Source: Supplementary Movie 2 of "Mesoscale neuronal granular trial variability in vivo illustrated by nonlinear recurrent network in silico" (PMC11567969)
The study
The authors image calcium signals of layer-2/3 neurons across the cortex of head-fixed mice on a treadmill, through a curved glass window replacing the skull. They record responses to repeated deep brain electrical stimulation or visual gratings and compare them with a simulated recurrent network.

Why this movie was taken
It illustrates the imaging itself, made with the one-photon RUSH system (35 cameras tiled together; field about 10 × 12 mm, resolution about 1.2 µm, usually 10 frames per second). Mice (Rasgrf2-2A-dCre/Ai148D) express the calcium sensor GCaMP6f in layer 2/3; it is brighter when calcium rises. Greyscale fluorescence. The centre shows the wide cortical view; straight seams are probably borders between camera tiles. Red, yellow, blue and green boxes mark four regions, enlarged in side panels with matching frames. No clock, scale bar or area labels are visible; playback speed is not stated, and only about 100 of 602 frames are distinct. Whether any stimulus is given in this clip is not stated.

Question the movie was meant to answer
What can be seen of calcium signals, over time, in the wide view and in the four enlarged regions?

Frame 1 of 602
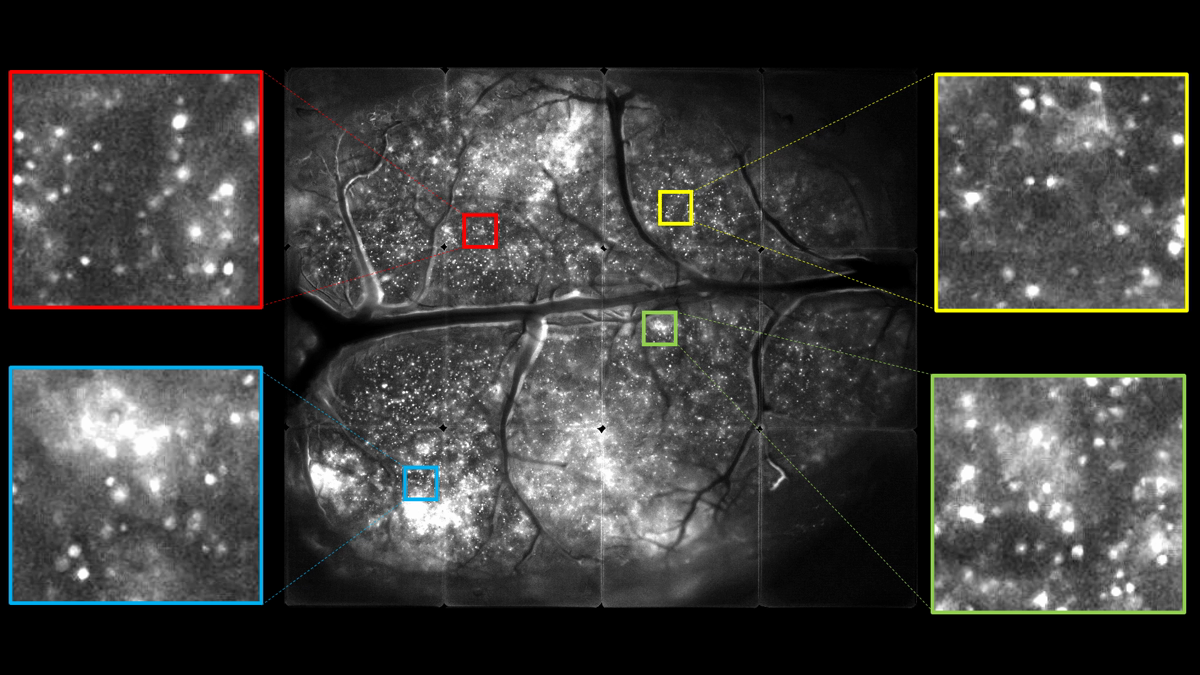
This is the layer-2/3 network across the dorsal cortex of both hemispheres in a living, awake mouse. These neurons, mostly excitatory pyramidal cells, receive input from layer 4 and other cortical areas, and exchange signals locally and over long range. When a neuron fires, calcium enters through voltage-gated channels and GCaMP6f brightens within about a tenth of a second, then fades over a few tenths (half-decay about 0.14 to 0.35 s in other mice, PMC4177405), so it reports bursts better than single spikes. The study asks how this network responds to repeated stimulation; whether any stimulus is given here is unknown.

The superior sagittal sinus runs dark between the hemispheres, with branching veins draining into it, because blood absorbs light and carries no sensor. Its broad forked end is probably the posterior confluence. Thousands of small bright spots fill the tissue between vessels and are probably cell bodies. The enlargements are exchanged within each row: the panel outlined red shows the yellow-box tissue and the reverse, and the panel outlined blue shows the green-box tissue and the reverse. At the red and yellow boxes somata stand apart over dim neuropil. They are denser at the blue box, and at the green box, beside the midline, several merge into a bright haze, probably sensor-filled dendrites and axons plus scattered, out-of-focus light. The brightest patches lie laterally in both hemispheres. One frame cannot separate current activity from uneven sensor expression or resting calcium; only brightness changes over time can.

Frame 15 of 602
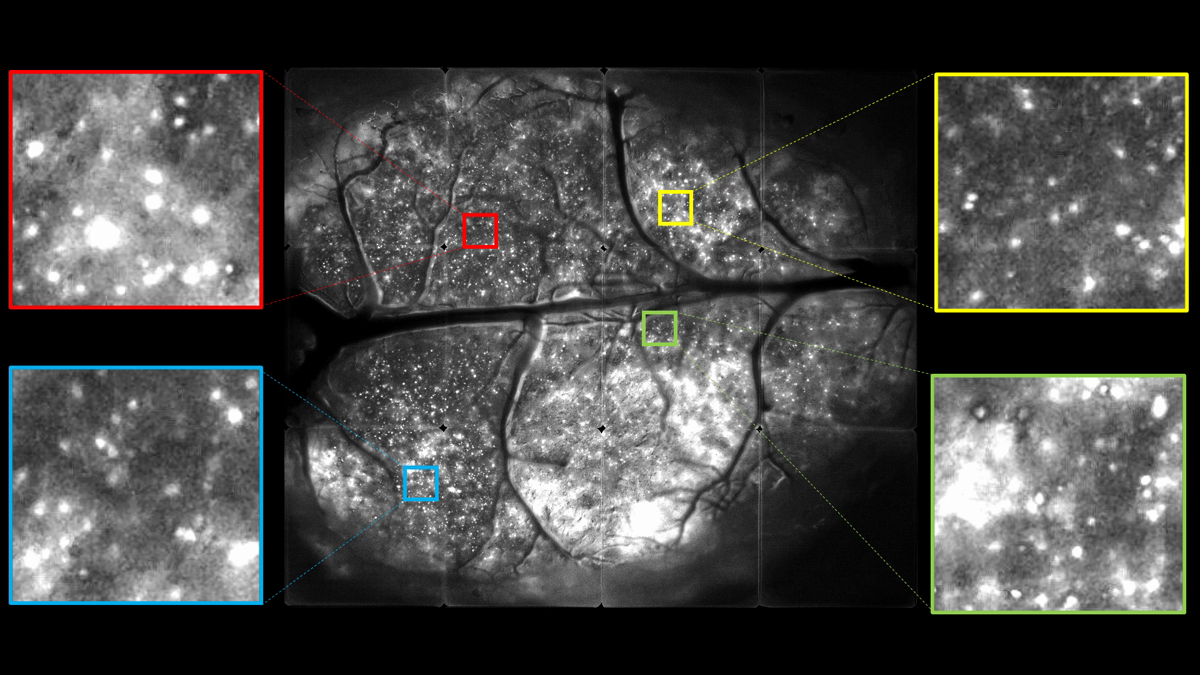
Activity in this network is shifting between cortical areas, so much of the patchy brightness in frame 1 reflected changing calcium rather than fixed sensor expression. The lateral patch in one hemisphere, the posterior-lateral haze lateral to the blue box and the small haze at the green box fade first, by frame 9. Then the hemisphere with the green box lights up across a broad territory between two large bridging veins, probably somatosensory cortex, while a smaller group of neurons brightens around the yellow box in the opposite hemisphere. Because other areas dim as these brighten, a global illumination change is unlikely.

The broad glow probably sums the calcium of many co-active neurons and their neuropil, plus scattered light. Its one-sidedness could reflect input from a limb or whisker movement, but behaviour is not shown.

At cell scale, neuropil and somata at the yellow box brighten together, as its panel (outlined red) shows, and different cells stand out than before, as expected if the box lies inside the newly active anterior group. Haze also thickens over one part of the blue-box tissue while separate cells stay visible beside it, so activation there is local rather than uniform.

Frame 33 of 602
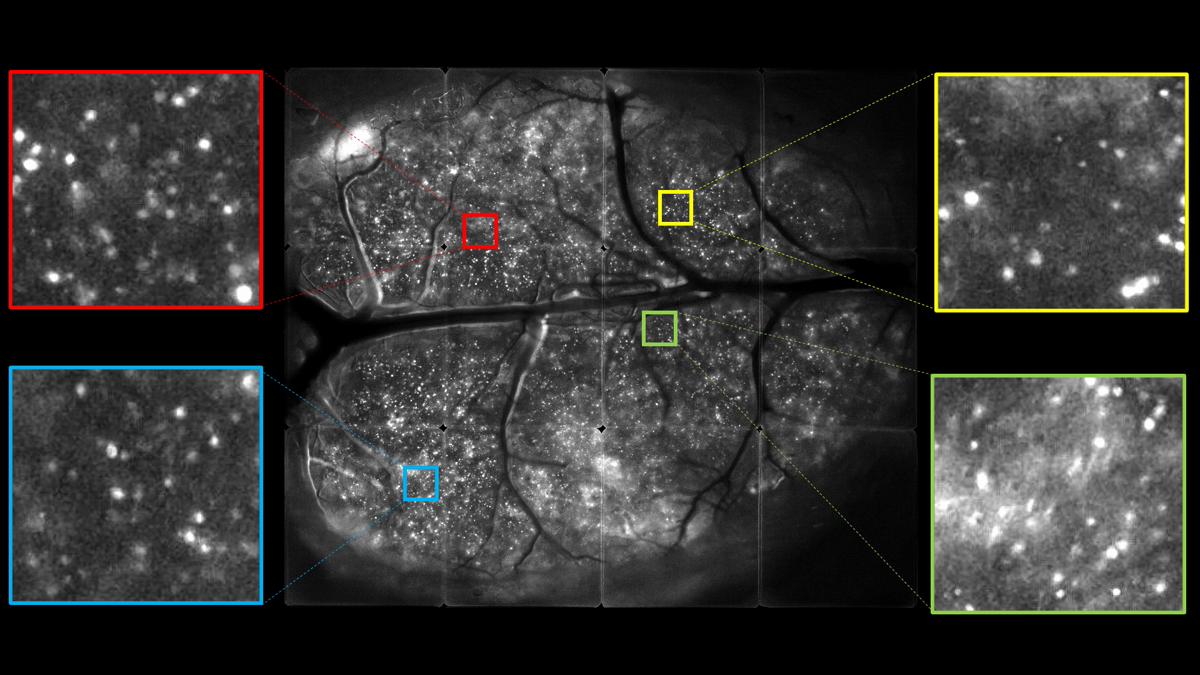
The large one-sided activation subsides unevenly while activity appears elsewhere. The probable somatosensory territory dims at its lateral edge, holds to frame 27, then collapses to a small central patch by frame 33. The group around the yellow box dips, recovers and falls within the same image updates, although it lies in the opposite hemisphere, so the two probably share part of their drive. Haze at the blue box also clears at frame 21 and partly returns at frame 27, and the patch lateral to that box fades by frame 33. By now, a compact, intense patch has appeared at the posterior-lateral edge of the opposite hemisphere, possibly a lateral visual or auditory area. Waning excitation, inhibition or changing input could explain this turnover; GCaMP6f's own decay alone would not produce the rebounds.

Among the yellow-box neurons, several cells light up at frame 21 and stay bright, while the largest spot persists to frame 27, then disappears at frame 33 as a faint central cluster becomes visible. Neighbours thus follow different time courses within one regional episode. That panel's background goes black at frame 21 while its tissue stays moderately bright, so this swing is contrast scaling rather than silent neuropil.

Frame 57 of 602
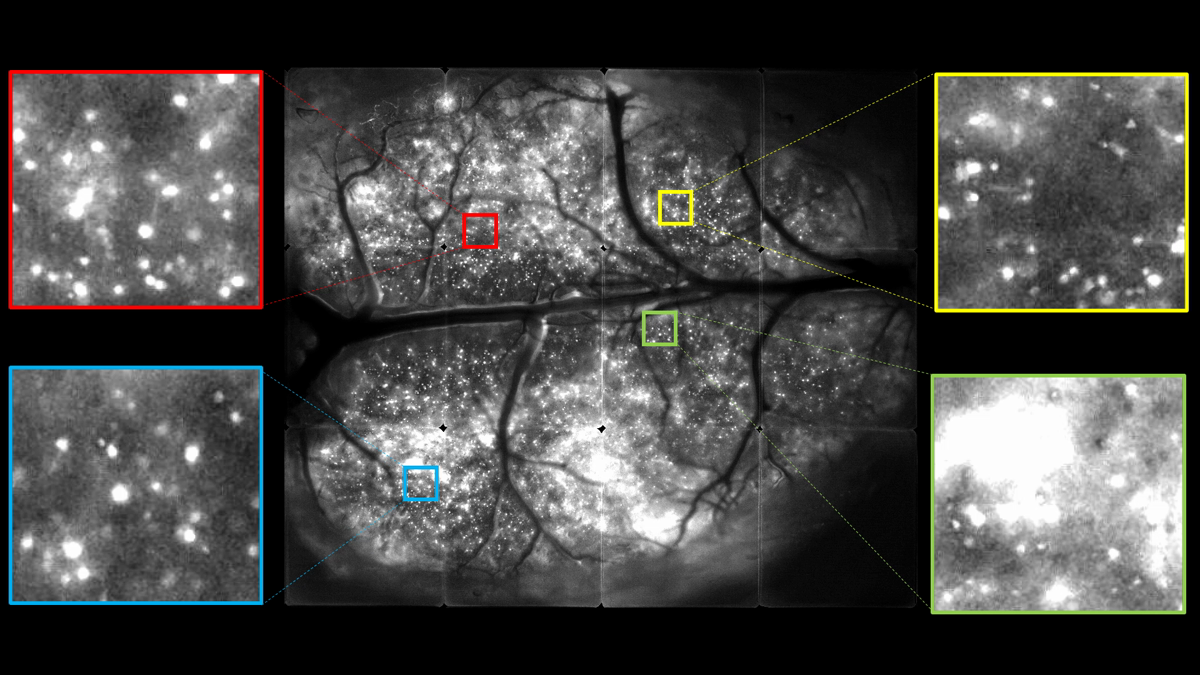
The network moves from local, one-sided activity to a broad activation of both hemispheres. First the probable somatosensory patch brightens and spreads again, then by frame 51 it dims as glow shifts to its lateral edge, while the compact posterior-lateral patch in the opposite hemisphere weakens. At that moment neurons at the yellow box brighten, one image before the rest. Lateral and posterior territories on both sides then light up almost together, by frame 57. Medial posterior cortex in the hemisphere with the blue box joins in, but tissue beside the midline across from it hardly changes and anterior cortex rises less, so a global illumination change is unlikely.

This near-synchrony suggests shared drive, perhaps thalamic input, callosal coupling or arousal linked to movement. In other awake mice ongoing activity is largely bilateral, with the two somatosensory cortices strongly correlated (PMC6510533). A stimulus is also possible, but neither it nor behaviour is shown. The early rise at the yellow box could mark earlier input there, but one image is too little to show that it leads.

Somata still stand out within the haze, which probably sums neuropil and scattered light. At the blue box the haze saturates over one half of the enlarged tissue while separate cells remain visible in the other, so recruitment has a sharp local border.

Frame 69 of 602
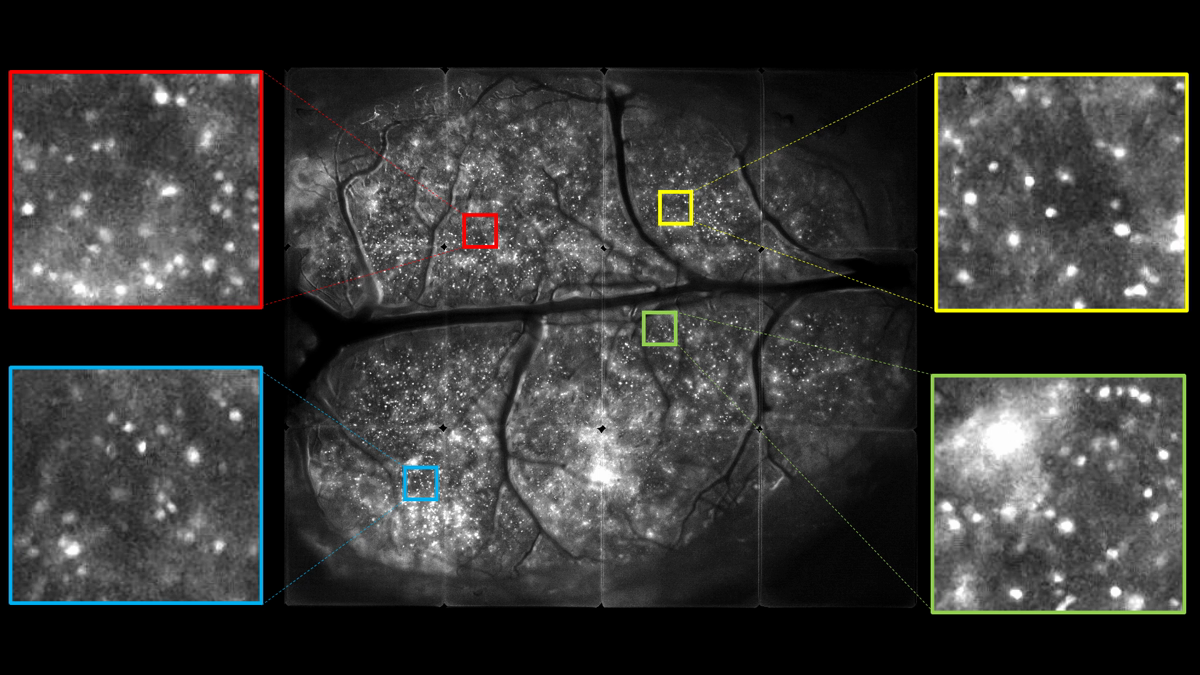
The broad two-sided activation collapses, and activity breaks up into local patches. By frame 63 most lateral territory on both sides has dimmed, but neurons lateral to the blue box now form an intense cluster, possibly in lateral visual or auditory cortex. By frame 69 that cluster has faded to separate bright somata, while a small core of the probable somatosensory patch persists. Shared drive has probably ended, perhaps helped by inhibition, with local input or recurrent excitation holding a few groups active.

Most of the drop falls within one image update. GCaMP6f fades over a few tenths of a second, so successive images are probably further apart than 0.1 s, and order within the collapse is lost.

At the blue box the haze retreats to a shrinking core at the medial border while individual cells emerge around it, several of them different at frames 63 and 69. This core and the intense cluster lateral to the same box are separate groups, so posterior-lateral cortex does not act as one block. Neurons at the green box, beside the midline, stay dim throughout.

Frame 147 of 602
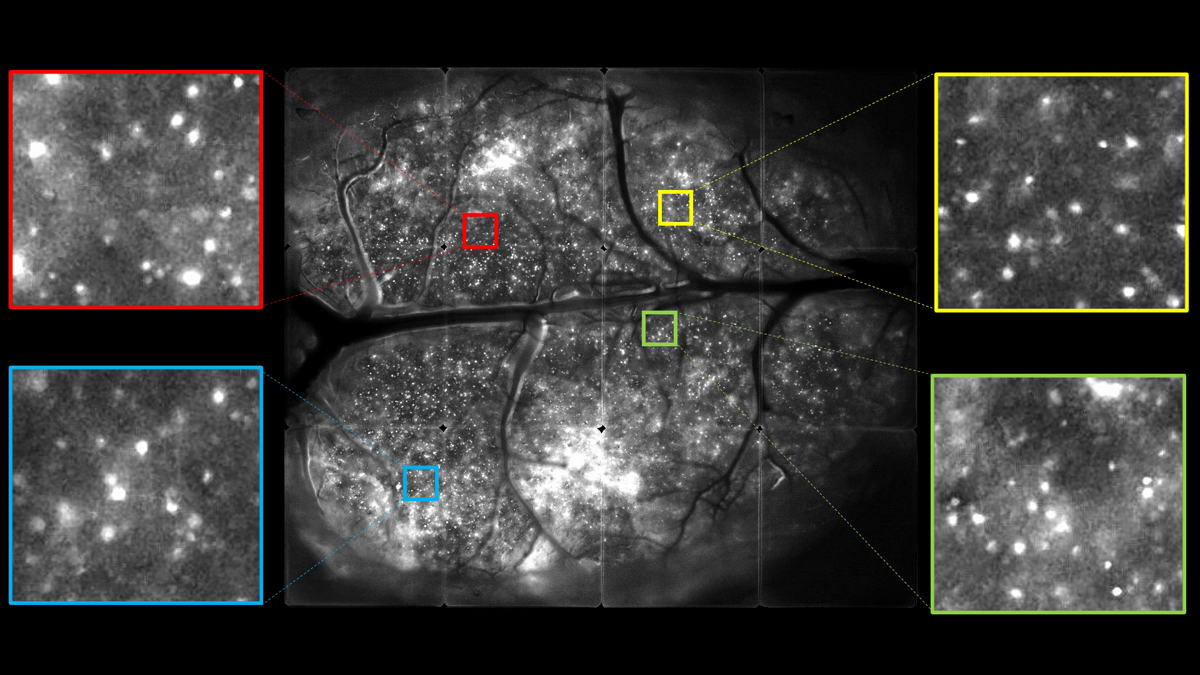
Lateral cortex in both hemispheres now goes through repeated, only partly synchronised activations. By frame 82 the probable somatosensory core has re-expanded into an intense patch, as a broad band lights up at a roughly matching site in the opposite hemisphere. The two then separate: by frame 95 the band has mostly faded while the patch persists, and by frame 121 the patch is dim while a compact group remains bright across the midline. The patch flares again at frame 123, and by frame 141 the cluster lateral to the blue box, the site used at frame 63, is intense as well. By frame 147 the patch and its partner are both strong, while tissue beside the midline stays low.

In other mice, bilateral cortical activity is strong and probably carried partly by callosal axons (PMC6510533), and thalamic or arousal input may be shared. Here such coupling probably recruits both sides, with local recurrence and inhibition setting how long each stays active. No stimulus or behaviour is shown.

Single neurons do not simply follow these patches. One cell at the green box is bright at frames 111 to 123, nearly dark at 129 and 135, although the somatosensory patch is still strong at 129, and bright again at 141. Local connections and its own inputs probably decide when it joins.

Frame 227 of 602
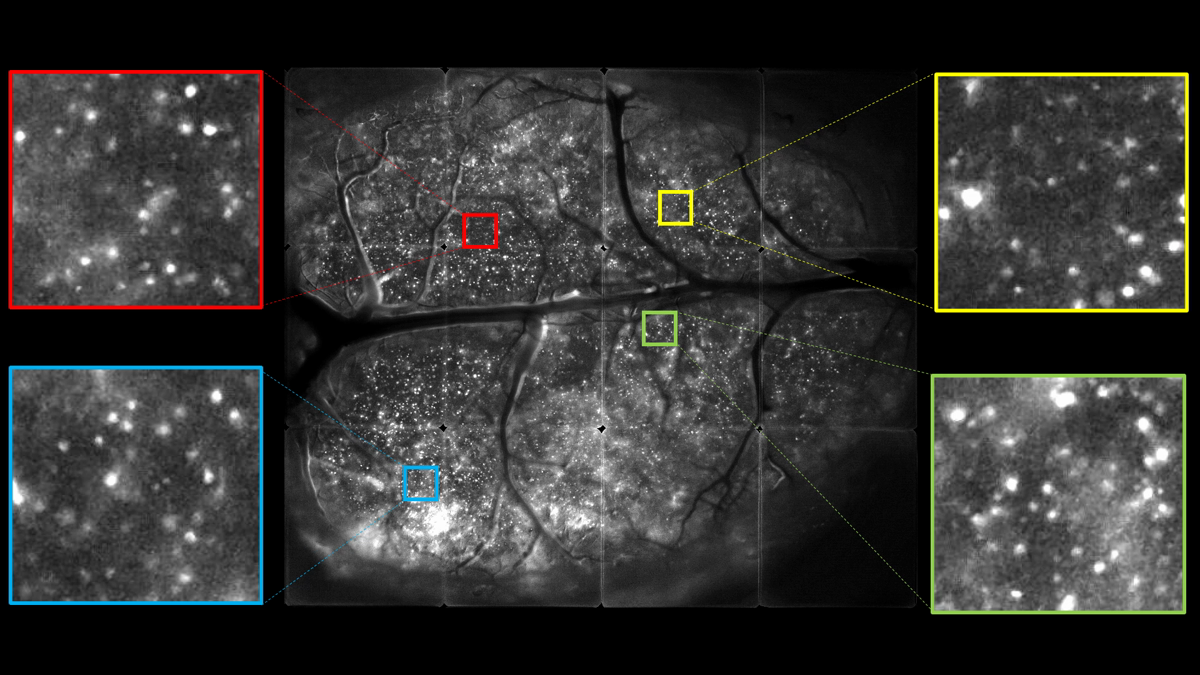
The network keeps re-engaging a few lateral cortical sites in changing combinations. After the two-sided peak at frame 147, both lateral patches weaken, and by frame 160 posterior cortex in the hemisphere with the red box is brighter. The probable somatosensory territory shrinks to a core at frame 174, then flares broadly at frames 177 to 187 without an equally strong partner across the midline. By frame 189, as it dims, a compact group at the partner site flares. The partner then spreads more widely at frames 209 to 215, before the somatosensory territory brightens again at frame 221. By frame 227 both are subdued, and neurons lateral to the blue box form an intense cluster, at the site used at frame 63.

The two sides thus alternate as well as co-activate. Stable input and recurrent wiring probably explain the reuse of sites, with changing drive and inhibition selecting the active group; a moving wave is not resolved.

At the green box, one central neuron is bright from frame 165 to 189, dim from 195 to 221 and bright again at 227, while its neighbours follow other courses. A lasting silence of this kind in one cell suggests a change in its own input or inhibition rather than an area-wide lull. The black background in its panel at frame 160 is contrast rescaling, because the tissue itself is then still fairly bright.

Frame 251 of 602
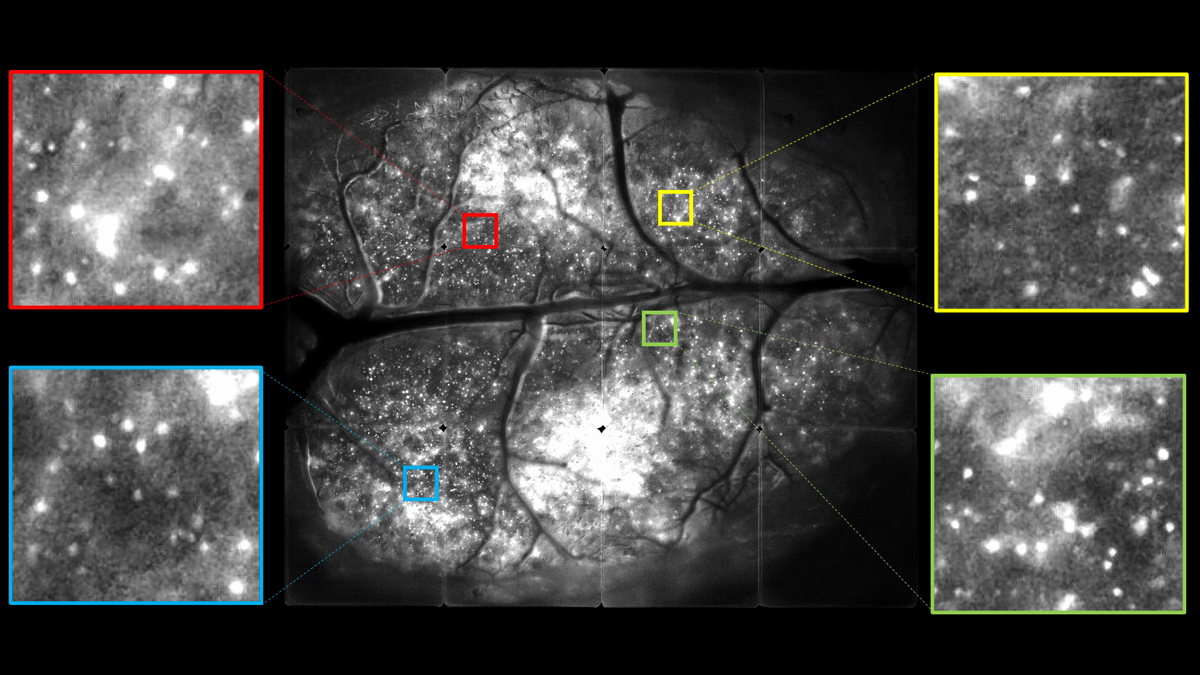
Lateral cortex passes through a lull, the quietest stretch so far, and then re-ignites on both sides. The cluster lateral to the blue box stays intense to frame 235. By frame 239 its glow has broken up into many separate bright somata around the box, and frame 243 repeats that image. At frame 247 lateral cortex is subdued on both sides. By frame 251 the probable somatosensory territory and its partner site across the midline are both intense, the former brighter and broader, while posterior tissue near the midline changes much less.

This resembles the paired peak at frame 147 and supports shared drive or callosal coupling, with recurrent excitation probably amplifying it. The rise fits within one image update, so which side led is unresolved. A movement or stimulus could have triggered it, but neither is shown.

Anterior cortex is drawn in as well. Several neurons at the yellow box keep their positions from frames 239 to 247, so these are probably the same cells staying active through the lull. At frame 251 haze floods that tissue, to about twice its earlier brightness, and a large new bright spot appears, as expected if frontal, perhaps motor, neurons share the drive to the lateral sites.

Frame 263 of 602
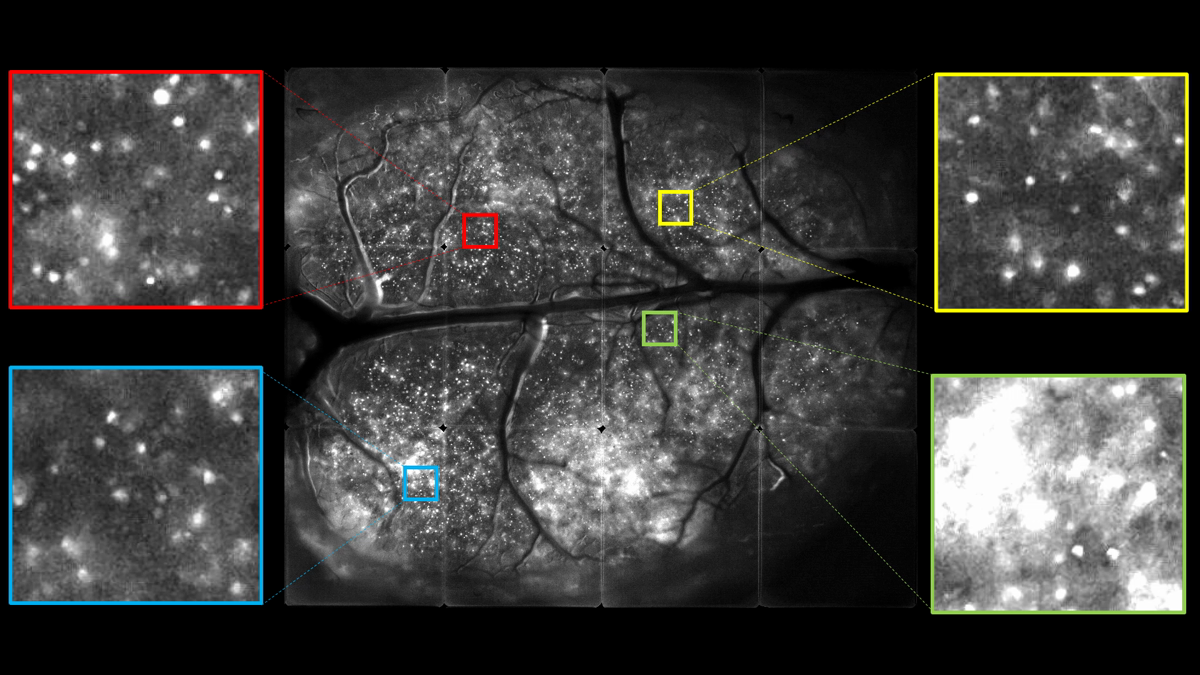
The paired activation decays unevenly, and some activity shifts into posterior-lateral cortex. By frame 257 both sites have dimmed but are still active. By frame 263 the partner site has broken up mostly into separate bright somata, while the probable somatosensory territory keeps a moderate, patchy glow. Neurons around the blue box are prominent as individual cells at frame 257. By frame 263 a compact haze forms along the medial border of that box, with a softer glow near the posterior-lateral edge of the cortex. The strong clusters of frames 63 and 227 lay on the lateral side of the box, and that tissue is now rather dim, so a different local group is being recruited. Shared drive has probably ended, leaving local input, recurrence and inhibition to set each site's decay; a travelling wave is not shown.

In the blue-box tissue, three neighbouring cells stay bright from frame 251 to 257. Beside them one cell appears and another strengthens, and these two remain at the same positions at frame 263. Haze then floods the other side of the enlarged field, where the same flare appears in the wide view, consistent with many co-active cells and their neuropil. A few neurons thus keep firing beside a newly active patch.

